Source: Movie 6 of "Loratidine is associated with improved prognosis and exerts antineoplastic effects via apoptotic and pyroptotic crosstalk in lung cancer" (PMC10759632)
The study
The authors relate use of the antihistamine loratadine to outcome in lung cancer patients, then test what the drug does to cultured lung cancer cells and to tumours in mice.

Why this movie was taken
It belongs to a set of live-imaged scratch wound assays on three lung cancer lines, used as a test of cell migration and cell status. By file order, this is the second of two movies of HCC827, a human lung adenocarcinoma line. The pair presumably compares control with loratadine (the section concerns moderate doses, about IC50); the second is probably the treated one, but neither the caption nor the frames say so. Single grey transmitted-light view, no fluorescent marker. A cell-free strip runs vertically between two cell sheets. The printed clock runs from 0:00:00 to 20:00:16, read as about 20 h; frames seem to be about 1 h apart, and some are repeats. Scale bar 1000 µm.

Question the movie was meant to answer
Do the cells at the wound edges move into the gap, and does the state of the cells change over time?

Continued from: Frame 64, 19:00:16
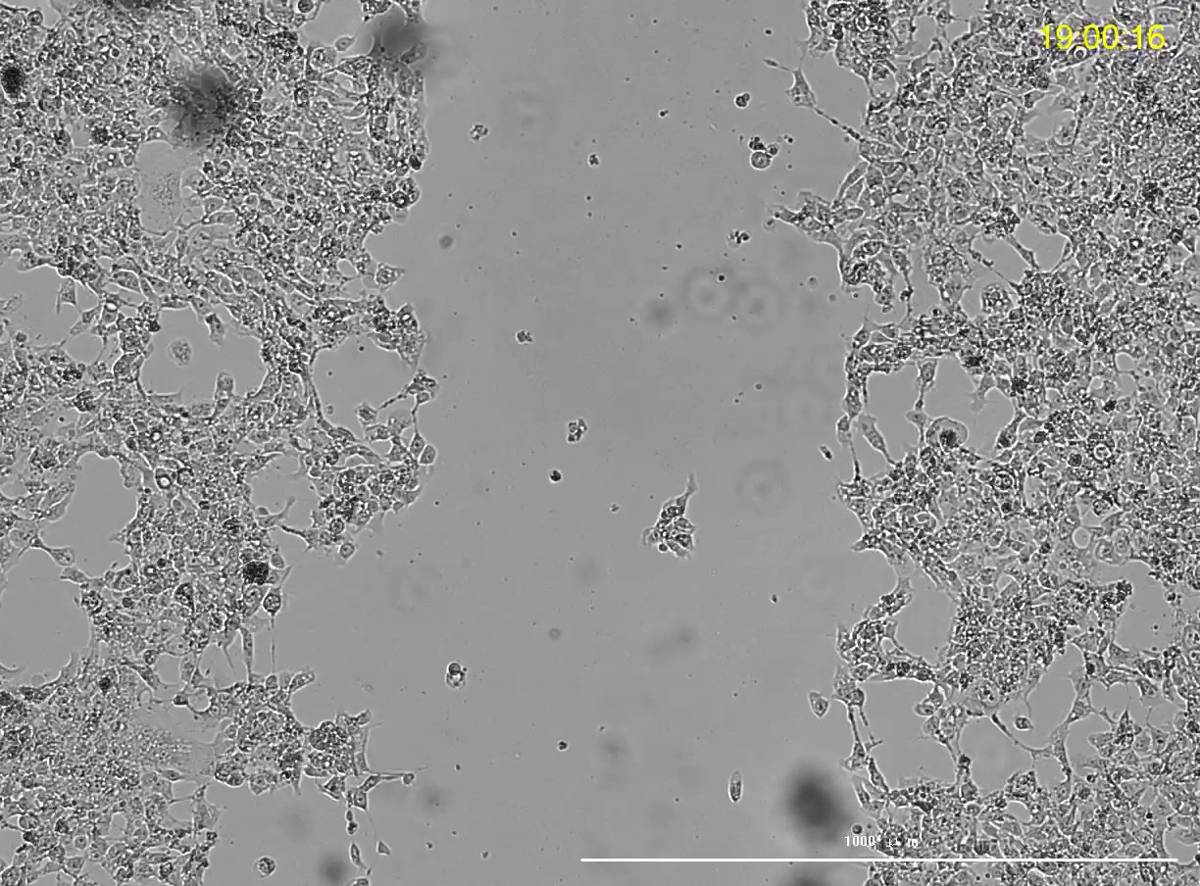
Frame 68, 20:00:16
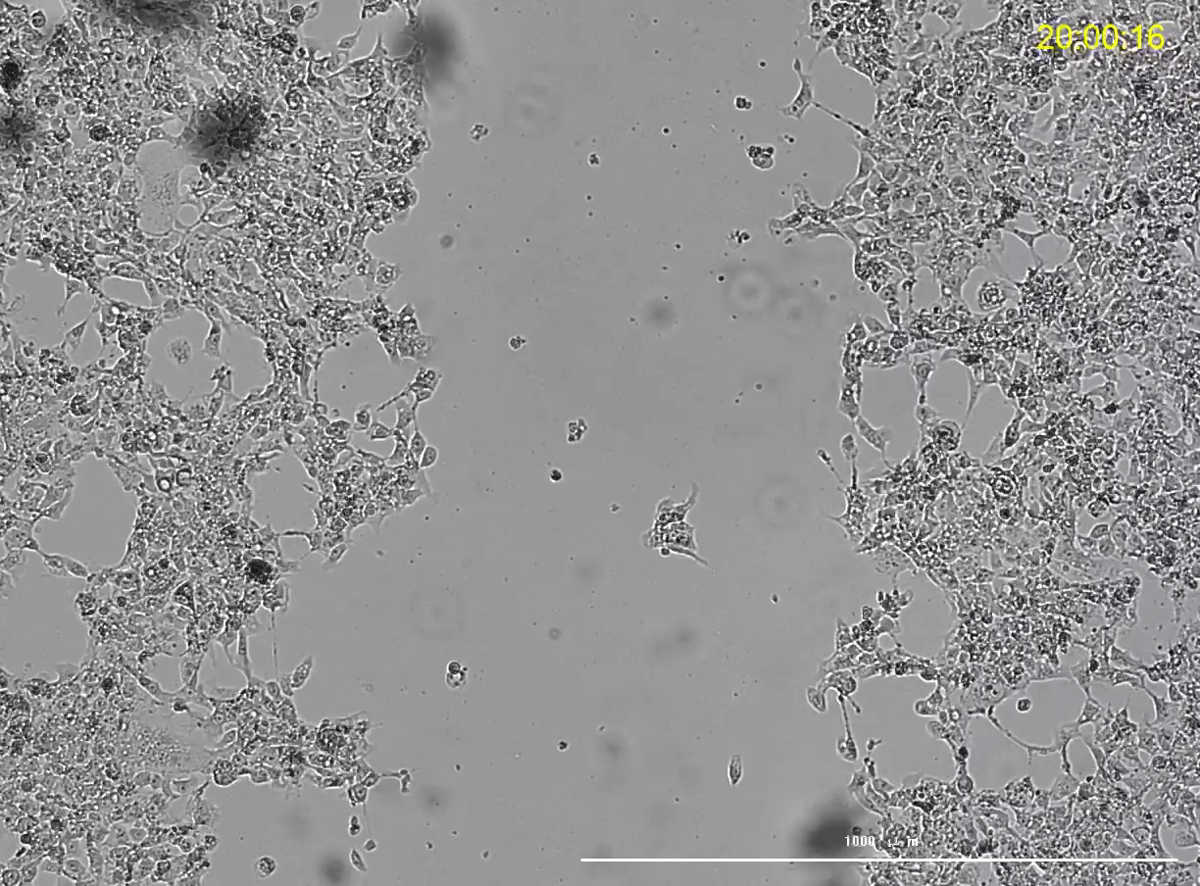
The sheets end the movie still trading local contacts without closing the wound, which stays nearly 0.7 mm wide at mid-height. The bridge across the left-hand bay did not last: its upper and lower cells are apart again. Farther inland, a slit in the aligned band opens into a clear hole, and cells leave the lower hole, which widens. This fits tension along the band outpacing adhesion. Yet two cells reach toward each other across the neighbouring hole, so protrusive activity continues.

On the lower right margin, a strand linking the sheet's parts apparently parts, leaving a rounded cell dangling, while a neighbouring free cell touches the sheet. The lone spindle cell still crawls, now nearer 30 µm/h.

The central cluster shortens its upper protrusion and sends out another on its opposite side, so it stays alive and contractile without settling on a direction. Over 20 h, cells remained motile, but cohesion became patchy and the sheets turned granular, with over three times as many refractile specks per area of cells as at the start. In the other HCC827 movie of the pair, specks rise by only about 40%, the sheets stay continuous and the mid-height gap narrows to about 0.14 mm. The contrast fits loratadine treatment here, but neither movie states it.

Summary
HCC827 sheets close a wound only if edge cells protrude and grip the substrate while junctions let them pull followers forward without tearing. At 0 h the two sheets are compact and mostly continuous around a gap of about 0.85 mm at mid-height. Cells advance on both sides by 3 h, about 80-90 µm on the left and 50 µm on the right, too fast for division to explain much of it. They also become angular and begin to separate. By 6 h the advance falters and holes enlarge; from 9 to 20 h protrusion, retraction and contact exchange leave the gap near 0.7 mm. The holes probably reflect contractile tension exceeding adhesion, with some cell loss. Small gaps still fill (17 and 19 h) while others open. Granularity climbs, most steeply after about 14 h, and by 20 h many cells form granular, crowded clumps and strands. In the gap, one cell crawls about 65 µm/h between 6 and 9 h, a lone cell still crawls at 17-20 h, a small cluster repeatedly spreads and compacts, and several rounded bodies bleb or fragment.

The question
Edge cells do move into the gap, but lasting closure comes mostly in the first 3 h and removes only about a fifth of the mid-height width. Cell state clearly changes: the polygonal sheet at 0 h is angular and perforated by 6 h, then granular, clumped and stranded at 12-20 h, with over three times as many refractile specks per area of cells. Cells remain motile, so the stall is not simple immobility. Blebbing or fragmenting bodies suggest some apoptosis, but no death marker measures it. In the other HCC827 movie the starting gap is similar, the sheets stay continuous, specks rise by only about 40%, and the mid-height gap narrows from 0.8 to about 0.14 mm in 20 h. In the two movie pairs from other lines, too, the first sheet stays largely continuous and narrows its gap, while the second stalls and ends as rounded, granular cells. This supports reading the present movie as the treated one, but no frame states it and each condition is a single field. In other work loratadine lowered HCC827 viability at 30-60 µM [PMC11819771].

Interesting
1. The sheets open holes while cells gather into dense clumps, resembling tissue dewetting. In other epithelia, spreading is modelled as a competition between traction on the substrate and contractile stress between cells [PMC11908352]. Contraction may win here. The pattern is clear and absent from the companion movie; the mechanism is a guess. Low-dose blebbistatin or a ROCK inhibitor, a denser collagen coating, and E-cadherin and paxillin imaging would test it, with a nuclear label to count lost cells.

2. Cells turn granular as the sheets contract. Cytotoxic cationic amphiphilic antihistamines cause lysosomal leakage in other lung cancer lines [PMC4972561], so swollen lysosomes are one guess; blebbing, or mere crowding of cells, is another. LysoTracker, galectin puncta and annexin V or caspase reporters beside the transmitted light would separate these.

3. Neighbours in the gap meet different fates: a cluster compacts by 17 h and protrudes again by 19-20 h, while one rounded cell of a pair fragments at 18 h and its partner stays round. Likewise, of two giant flat cells in the left sheet, one acquires a hole at 15 h and is gone by 17 h while the other stays spread to 20 h. These are few cells. A death reporter with DNA and focal-adhesion labels, followed across many cells, would show whether adhesion, ploidy or chance decides.

